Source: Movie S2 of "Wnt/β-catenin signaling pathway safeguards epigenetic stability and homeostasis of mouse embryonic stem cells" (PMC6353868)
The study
The authors compare mouse embryonic stem cells kept for few passages (young passage) or many passages (old passage) in serum + LIF medium, and examine Wnt/β-catenin activity, DNA methylation and the ability to differentiate. Two lines are used, E14 and GS1.

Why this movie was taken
It is one of four movies, young and old passage for each line, used to assess differentiation in embryoid bodies. This one is young-passage GS1 (129 Sv strain; analysed up to passage 22), with no genetic modification described. Cells were grown without LIF in hanging drops for 2 days, then in suspension, and plated on gelatin-coated dishes on day 5; filming is at day 12. Single panel, greyscale transmitted light; no fluorescent marker. The caption says one embryoid body is shown. One frame every 10 s, so faster motion is undersampled; printed clock 00:00 to 08:00 (mm:ss), 49 frames. Scale bar 1000 µm.

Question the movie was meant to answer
Does any part of the embryoid body move spontaneously at this stage, and if so, where and in what way?

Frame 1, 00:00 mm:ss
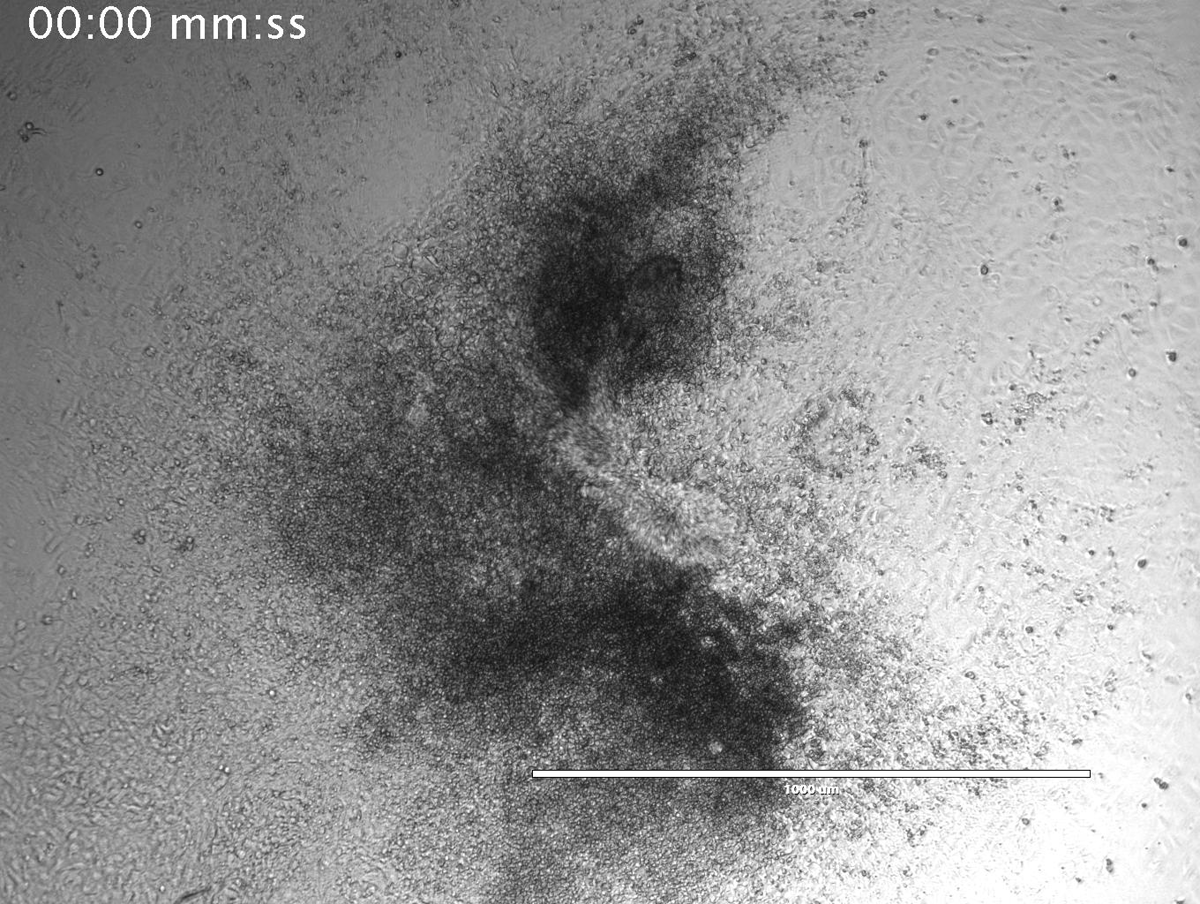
This embryoid body has spent a week attached to gelatin, and its cells have spread into a mixed tissue. Dense masses, where stacked cells block the light, grade into a thin outgrowth of flattened cells across the dish. Removing LIF takes away a signal that holds embryonic stem cells in self-renewal, and aggregation lets them signal to one another. In other embryoid body studies, derivatives of all three germ layers then form, with early Wnt/β-catenin activity promoting mesoderm, including heart precursors. By about this age, cardiomyocytes often contract spontaneously: pacemaker-like cells fire, calcium enters and is released from internal stores, actomyosin shortens, and gap junctions spread the beat. The movie tests whether these young-passage GS1 cells have built such working tissue.

Between the two densest masses lies a paler strip about 0.4 mm long, its texture smeared and finely streaked while neighbouring cells look granular and sharp. Movement during the exposure could cause this, but so could aligned cells or tissue raised out of focus, so one still cannot show contraction. Nor can cell identity be read without a marker. If the strip beats about once a second, frames 10 s apart will catch scattered phases of the cycle, showing where tissue moves but not its true rate.

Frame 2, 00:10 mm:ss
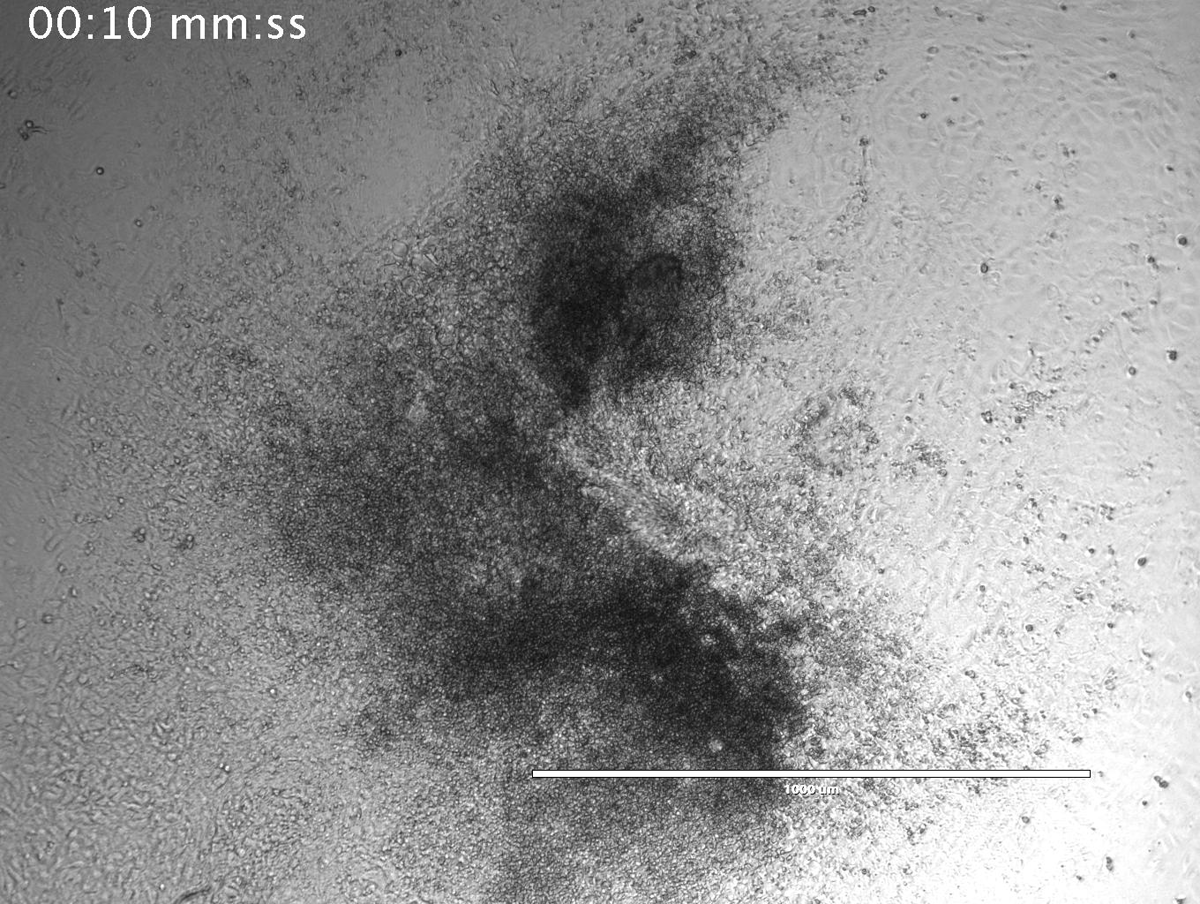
The strip between the two dense masses is moving. Cells at its end nearest the upper mass were smeared ten seconds ago and now resolve as sharp grains, and much of its broader part has cleared too. The motion reaches beyond the strip: cells along the flank of the upper mass that faces the thicker tissue have shifted by about 3 µm. The thin outgrowth stayed sharp in both frames, so the change belongs to the tissue and is not a focus shift across the dish. This weakens my earlier alternatives, because fixed alignment or permanently raised tissue would not clear in ten seconds, although some streaking remains in the middle of the strip.

Crawling cells usually cover well under a micrometre in this time, so a fast contraction is more likely. Probably the two frames caught coupled cardiomyocytes at different phases of shortening and relaxing. Two frames cannot say which lies nearer the resting position, whether the movement repeats, or its rhythm.

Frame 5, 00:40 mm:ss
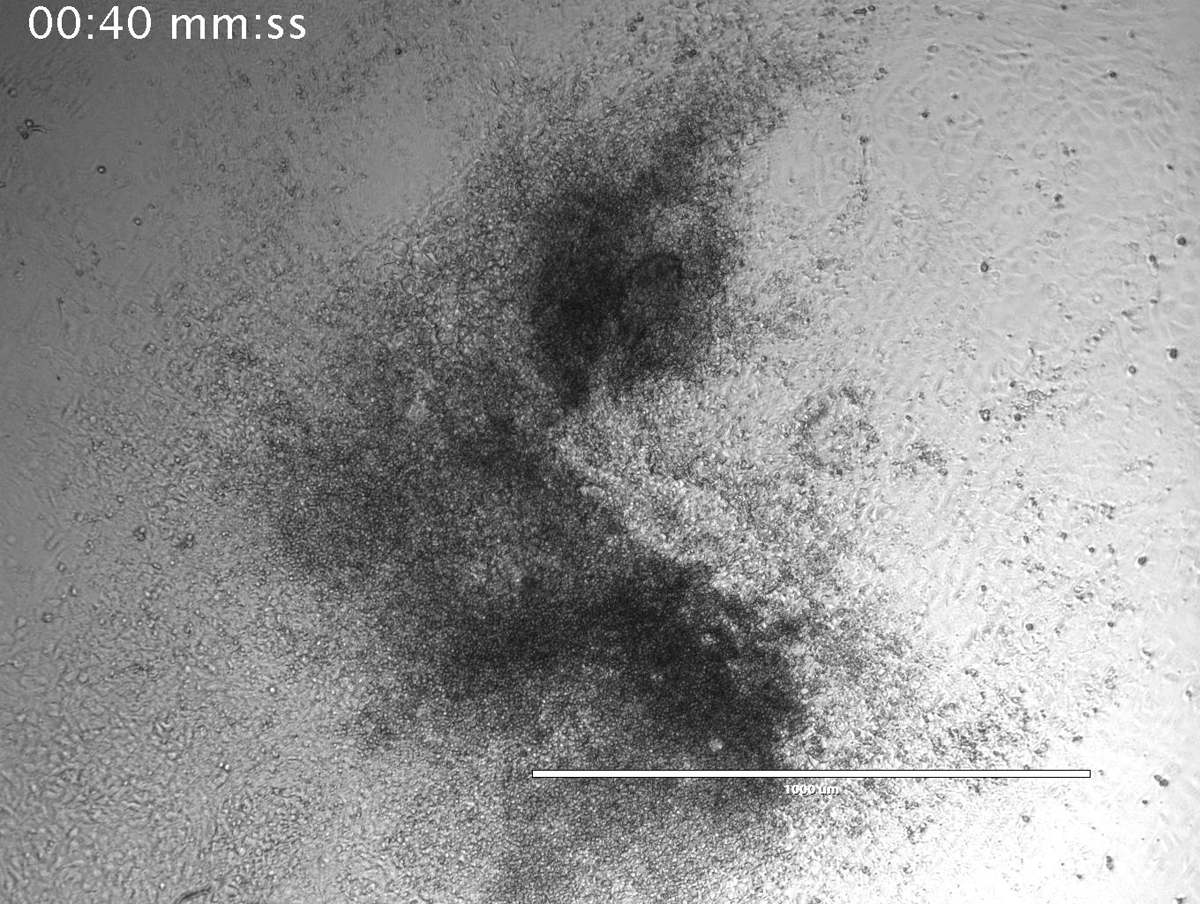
The strip has contracted and then come to rest, so the motion recurs. At 00:20 its cells sat up to about 8 µm from where they lie at 00:30 and 00:40, drawn in from both sides and from the far end toward a seam near the strip's outgrowth edge. They were nearly as sharp there as at rest, so this sample caught a slow moment, probably the peak of shortening. The streaked look at 00:20 therefore comes mainly from crowded, displaced cells and not from blur. Against the resting places now visible, the cells at 00:10 were still a few micrometres short of home.

The grains hold the same places in both quiet frames, as expected if the tissue recoils to a fixed resting length after each shortening. That fits beating cardiomyocytes, which relax as calcium is pumped back into stores and out of the cell, better than migration, which would leave cells displaced. Two still frames in a row could mean a real pause, or merely two samples falling between beats. Convergence from several sides suggests that shortening is not along a single axis.

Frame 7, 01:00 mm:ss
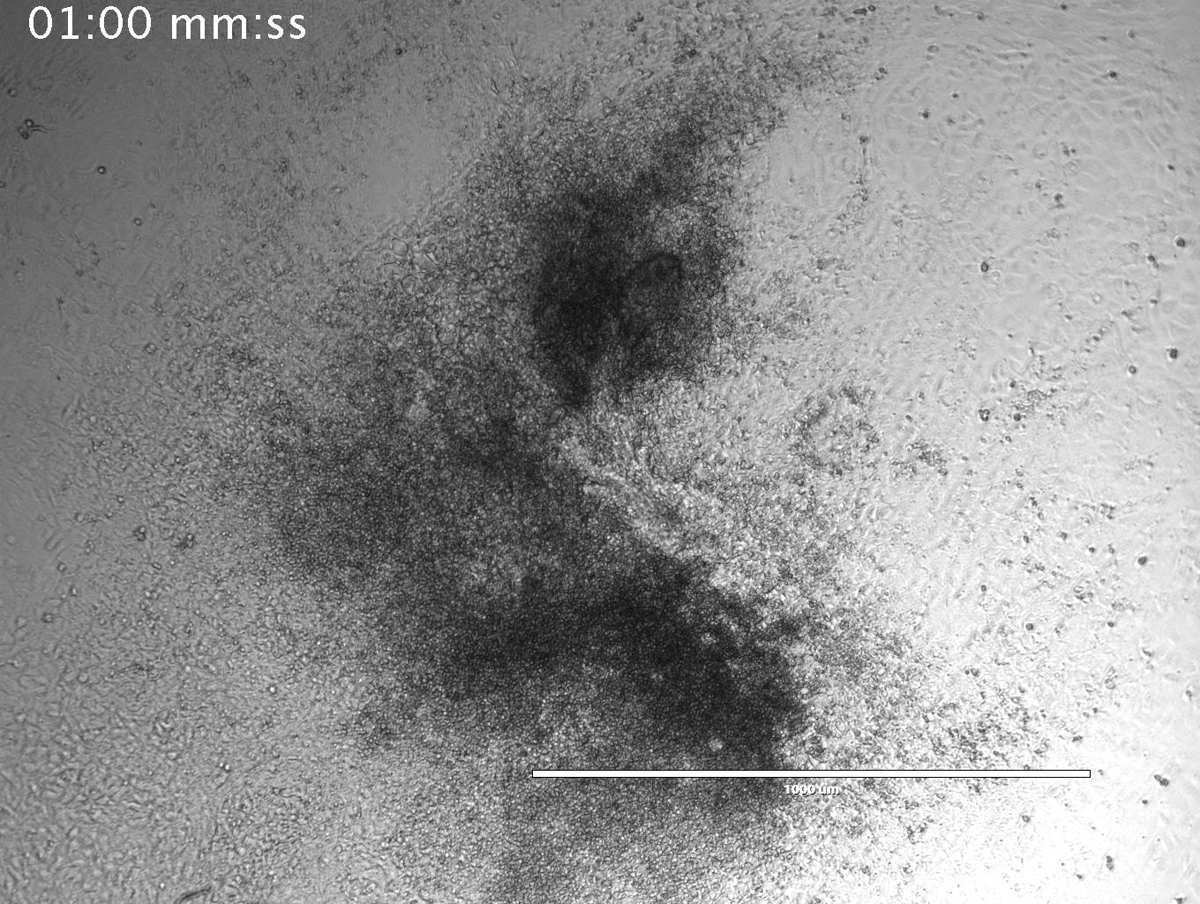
The strip has contracted again after a quiet spell, and it took up the same shape as before. At 00:50 its cells were within about 1 µm of their resting places. At 01:00 they are drawn inward by about 5 µm on average, in almost exactly the arrangement seen at 00:20, and their grain is again sharp. The tissue has therefore reached or nearly reached its fullest shortening at the moment of exposure. Cells along the whole strip shift together, which suggests they act as one unit, probably with gap junctions passing the action potential between cardiomyocytes, although passive pulling of neighbours could widen the moving area. Returning to one contracted shape as well as one resting shape points to fixed attachments and a fixed arrangement of contracting cells.

A second, smaller area moves too. A ring-shaped cluster in the thin outgrowth, about 0.2 mm beyond the strip's edge, shifted by about 2 µm at 00:50, when the strip was nearly relaxed, and was back by 01:00. It may be a separate patch of contracting cells. Most of the outgrowth stays still.

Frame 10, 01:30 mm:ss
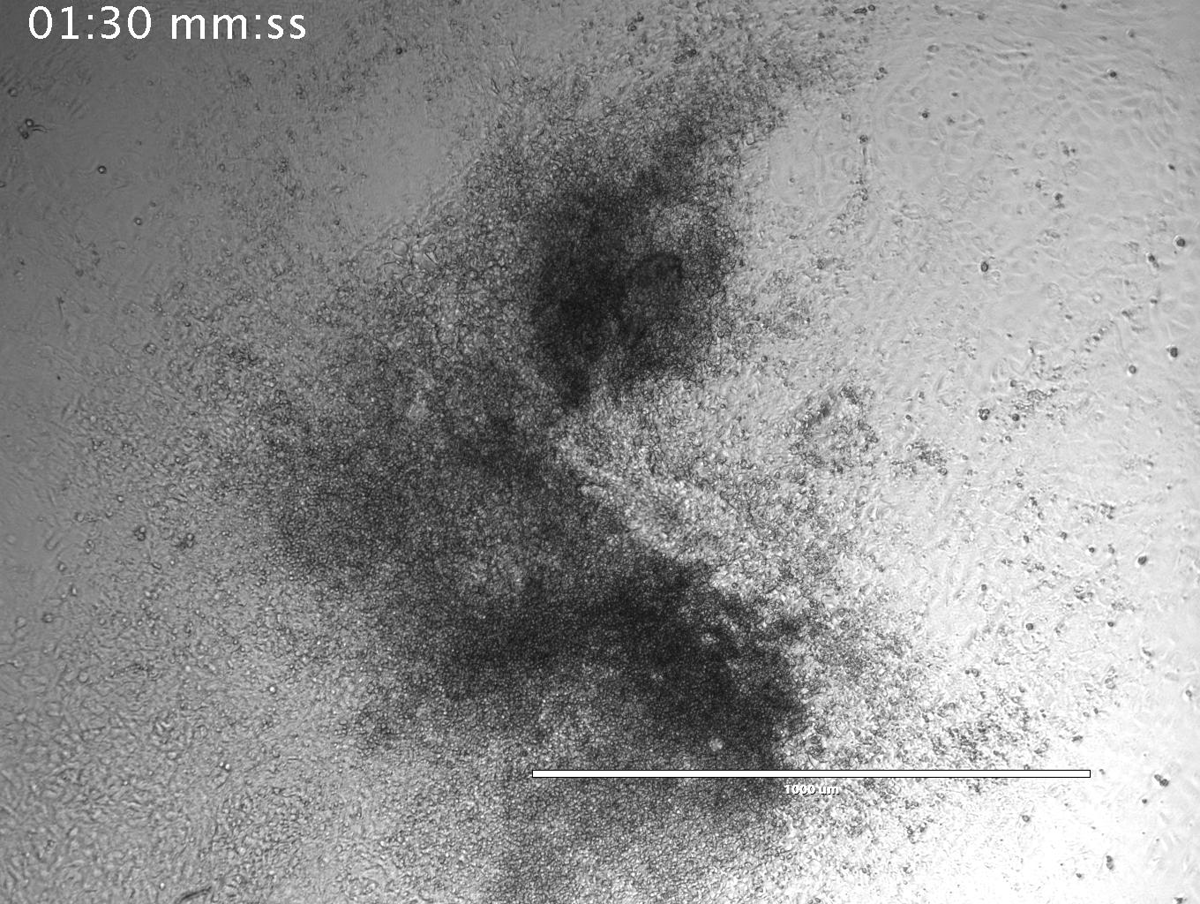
The strip was caught at three different points of its cycle and has now almost relaxed. At 01:10 its cells were about three-quarters of the way into the contracted shape, while the flank of the upper mass had largely let go. At 01:20 the strip was fully drawn in again, and by 01:30 it lies within about 1.5 µm of rest. The flank thus seems to relax ahead of the strip. That near-complete return again suggests shortening followed by elastic recoil, as in cardiomyocytes.

These samples need not belong to one contraction lasting over 20 s. The order full, partial, full, nearly relaxed from 01:00 to 01:30 cannot be a single smooth twitch, so each sample probably caught a separate, brief beat. It is not an even step through a cycle either, so the beat probably varies a little in timing. Bursts of firing with pauses remain possible. The ring-shaped cluster in the outgrowth moved again at 01:30, about 2 µm, and once more the strip was late in its relaxation. This hints that the two patches are coupled.

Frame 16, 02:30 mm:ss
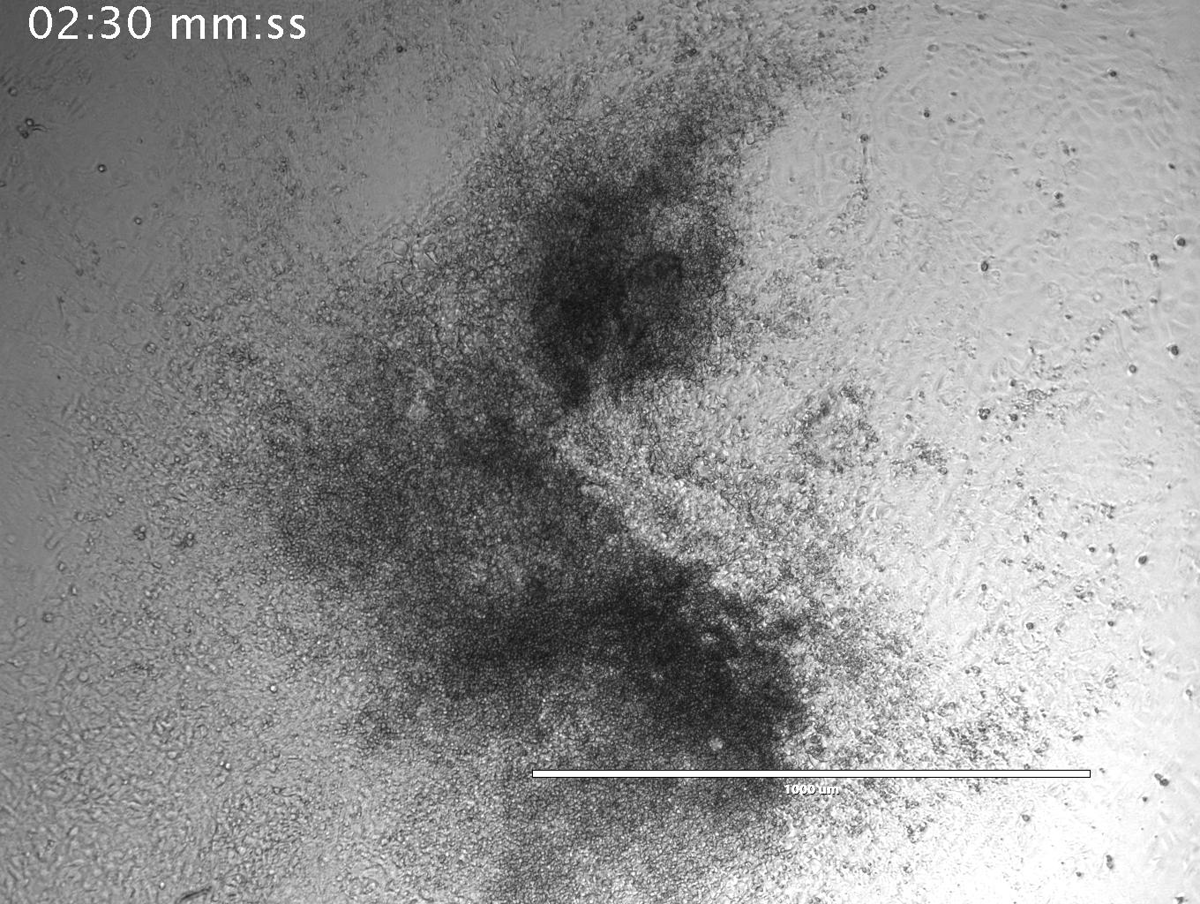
A contraction was caught near its start, and it begins beside the upper mass. The cells were at rest at 01:40. At 01:50 the flank of the upper mass had already moved about 3 µm, while the broader part of the strip lay close to rest. The strip's upper end was blurred and drawn toward the upper mass, as if stretched by it. At 02:00 the flank was still fully displaced and the strip was about three-quarters drawn in, also blurred. Both samples are softer than the sharp, fully contracted ones, so the tissue was moving fast in them.

Fast movement suits shortening, which in human stem cell-derived cardiomyocytes tends to be quicker than relaxation (PMC3984432). So excitation probably arises in or near the flank and spreads down into the strip, which also fits the flank relaxing first at 01:10. The blur seen at 00:00 has the same form. The cells rested at 02:10 and 02:20. At 02:30 the strip was almost at rest while the ring-shaped cluster in the outgrowth moved, its third movement seen at a late stage of the strip's cycle. A steady beat and bursts both remain possible.

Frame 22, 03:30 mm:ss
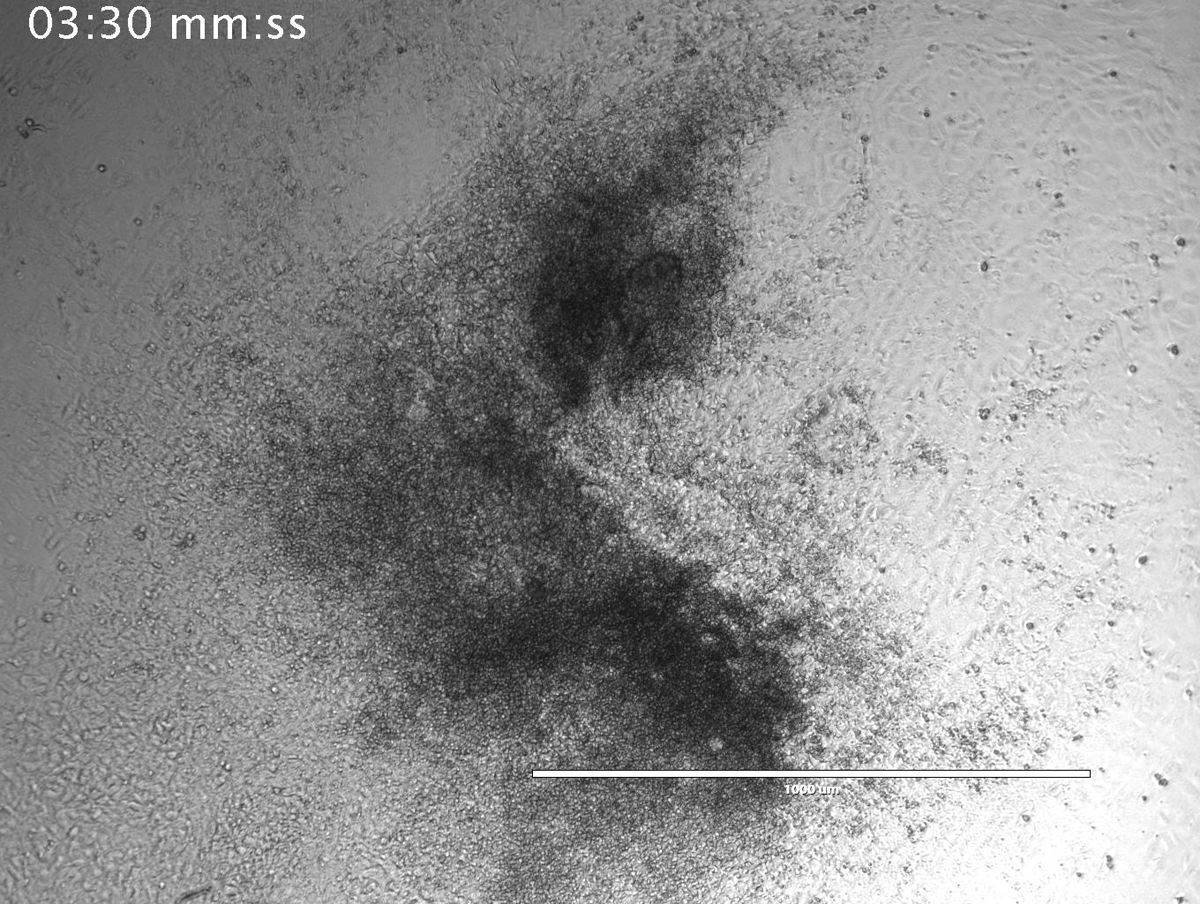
The strip went through another active spell and returned to rest, with its two ends caught at opposite stages. At 02:40 the cells were at rest. At 02:50 the flank of the upper mass had moved nearly 2 µm and the strip's upper end was blurred and pulled toward it, while the broader part had not moved. This is the start of a contraction, a little earlier than the stage seen at 01:50. At 03:00 the strip was about two-thirds drawn in, but the flank had largely let go, so the tissue was relaxing. A slight displacement remained at 03:10, and at 03:20 and 03:30 the cells lie at rest.

The flank leading and the strip following has now been seen twice, which suggests a fixed path of excitation, as in coupled cardiomyocytes, and not random jostling. The spell began a minute after the last one, but the stages do not match: the strip was still contracting at 02:00 and was relaxing at 03:00. A steady beat sampled too slowly and separate bursts therefore both remain open. The ring-shaped cluster did not move this time.

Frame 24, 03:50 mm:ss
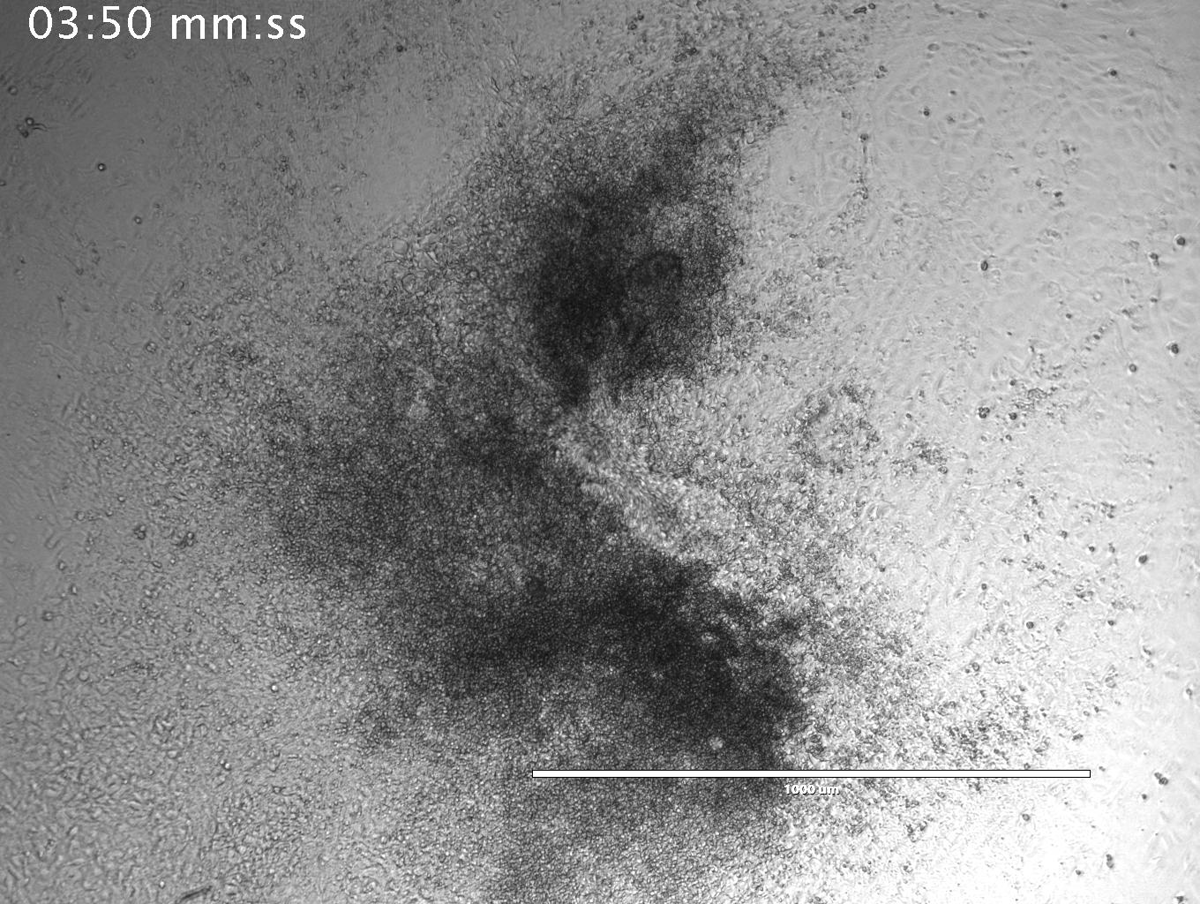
A new contraction has begun beside the upper mass after a short rest. At 03:40 the cells kept their resting places. At 03:50 the flank of the upper mass has moved by more than 2 µm, and the strip's upper end is blurred as it is drawn toward the mass, while most of the broader part has hardly moved. The thin outgrowth stays still.

This is the third time the flank has been caught moving before the strip, at 01:50, 02:50 and now, each at a slightly different stage. It strengthens the case that the beat starts in or near the flank and then spreads down the strip, probably through gap junctions between cardiomyocytes. The pull on the resting strip is probably passive stretch from neighbours that have already shortened. The one-minute spacing could come from a nearly steady beat sampled too slowly, or from bursts once a minute. The samples that followed the first two starts caught different stages, so no beat rate can be derived. No marker confirms that the cells are heart muscle.

